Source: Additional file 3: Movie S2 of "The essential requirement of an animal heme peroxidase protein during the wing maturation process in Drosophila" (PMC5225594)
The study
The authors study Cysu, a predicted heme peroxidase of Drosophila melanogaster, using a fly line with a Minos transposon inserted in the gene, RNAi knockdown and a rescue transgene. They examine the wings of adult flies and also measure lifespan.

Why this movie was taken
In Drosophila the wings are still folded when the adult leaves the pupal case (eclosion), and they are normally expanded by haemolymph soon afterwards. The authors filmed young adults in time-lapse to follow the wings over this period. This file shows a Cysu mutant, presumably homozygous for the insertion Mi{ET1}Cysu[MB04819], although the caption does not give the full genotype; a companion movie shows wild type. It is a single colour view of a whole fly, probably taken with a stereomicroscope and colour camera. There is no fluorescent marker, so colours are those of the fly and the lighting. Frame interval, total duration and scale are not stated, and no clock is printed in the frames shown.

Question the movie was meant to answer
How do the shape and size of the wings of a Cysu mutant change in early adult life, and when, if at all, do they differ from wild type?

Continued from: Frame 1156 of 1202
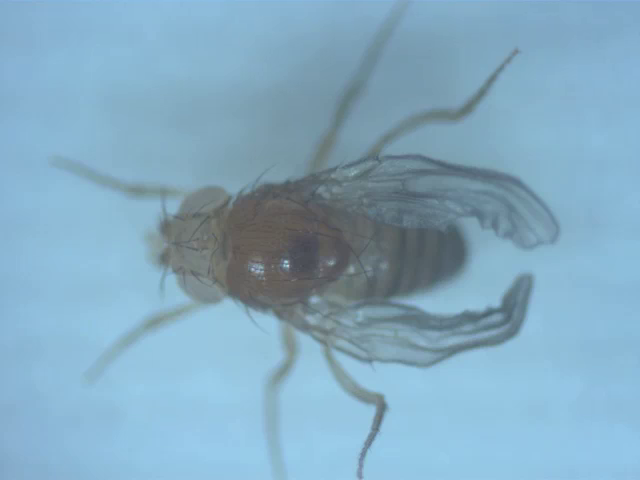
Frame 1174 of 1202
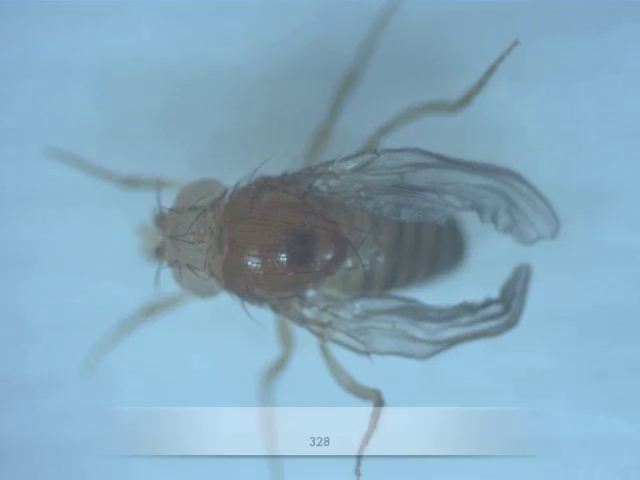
The mutant is nearly motionless, and its wings have not recovered. This is a second view of the same stance: apart from a small change in magnification, the legs and wings have each shifted very slightly, so it was taken separately. The right wing's curled tip and crimped trailing margin, and the left wing's folds and terminal bend, are all unchanged. Because the fly has hardly moved, this adds little to the evidence that the cuticle has hardened, but it shows no slow reopening either.

The printed 328 does not settle the timing. The number rose by 21 over the last three stills but by only 18 over the seven before, so it is not a count of the pictures shown; it could be elapsed time or original image numbers with many skipped. The thorax and abdominal bands are a better guide: they are already well tanned, and in other work sclerotization and darkening occupy about the first 3 h after eclosion, whereas the wings expand within about 30 min [PMC6936260]. A simple delay of expansion is therefore unlikely. Whether the sheets bonded remains unresolved.

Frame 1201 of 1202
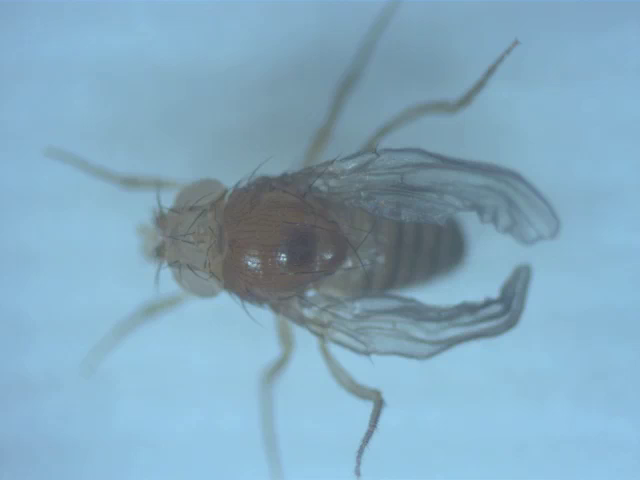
The mutant shows no change: wings, legs and bristles all keep their positions while the printed 328 fades, so this is one held image and no new test of whether the cuticle has set.

The final state is still informative. In both wings the part nearer the hinge is fairly clear and open, with distinct veins, whereas the outer part is crimped or bent and its lengthwise veins crowd together. Haemolymph therefore reached and partly spread both blades. The right wing then lost flatness it had gained, which points to a failure to hold the expanded shape, while the left never fully opened distally. Sheets that failed to bond or stiffen flat could explain the right wing, and folds hardening too early could explain the left. The wild-type companion fly makes the contrast: both its wings spread evenly and stay flat and smooth-edged once its thorax is as tanned as this one. Cysu-dependent cross-linking is a plausible link, but one fly of each kind, with probable recording gaps and no visible cells or sheet separation, cannot establish it.

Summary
After eclosion, haemolymph pressure unfolds the wing bag; in normal flies the epithelial cells are then cleared while the two cuticle sheets bond and harden. The movie is a series of photographs, each held for about 30 frames, so it gives order but not speed. This mutant begins with both wings pleated (one held image until about frame 91), and unfolding is visible by frame 94. The right wing leads once the tips have parted (by frame 148), lengthens to about frame 304, widens by roughly two fifths around frames 424–454, and is largely flat by about frames 604–988. The left wing opens near the hinge, but its end stays bent even when clear of its neighbour (frame 934). Across one step, probably a recording gap, the right blade then appears notched and curled (frame 1012; persisting at 1024). By frame 1141 the thorax and abdominal bands are darker, consistent with tanning, yet both wings are still misshapen at frame 1201. The printed numbers 289 (frame 874), 307 (shortly before 1108) and 328 (from 1174) do not count the pictures shown; they may be elapsed time or image numbers. Cells, haemolymph flow and sheet bonding were never visible.

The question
The movie answers partly. The mutant starts expansion, so its wings can receive haemolymph (frames 94–454). The right wing becomes longer, broader and mostly flat, then loses flatness between 988 and 1012; the left never fully opens at its end. Both finish crimped or bent (1201), with much of their gained length retained, so shape fails more clearly than length. In the wild-type companion both wings start folded too, but spread evenly, already broadly by its second image, and then stay flat and smooth-edged when the thorax is as tanned as in the late mutant. The two therefore differ first in how evenly and broadly the wings open, and later, most clearly, in whether the blade stays flat. This suggests a defect in keeping or setting the expanded blade, plus incomplete distal opening on one side. It fits earlier work in which Cysu knockdown bent the wing and loss of its partner Duox left gaps between the sheets [PMC4654585]. The time of divergence cannot be given, because neither movie has a usable clock and the right wing's change falls in a probable gap. One fly of each kind cannot establish Cysu as the cause.

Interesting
1. The right wing's trailing margin and tip deform while its leading edge remains an even arch (1012–1024). Thick veins may brace sheets that bonded poorly. Wild-type wings swung outward in the same way keep smooth margins, so the posture alone does not cause it. The deformation is fairly certain, the cause is not. Cross-sections before and after this stage, with live imaging of labelled wing epithelium, could test for unbonded sheets or uncleared cells.

2. The two wings of one animal fail differently: the left end stays folded after losing contact with the right wing. Early stiffening or poor distal filling could explain this. An early snag is less likely to be enough, since wild-type wing ends also meet at the midline and still open. Confidence is moderate. Scoring many mutant and rescued flies, separating wing tips at eclosion and tracking injected dye would distinguish these.

3. Two late features look like normal maturation rather than a mutant defect: the abdomen becomes much shorter relative to the thorax, and a dark patch appears at the rear midline of the thorax (frames 1141–1201). The tanned wild-type fly shows both. The mutant thus seems to complete general maturation while its wings do not, though tilt affects the abdominal measure and the nature of the patch is unknown. Confidence is moderate. Staged side views and dissection of both genotypes would test it.

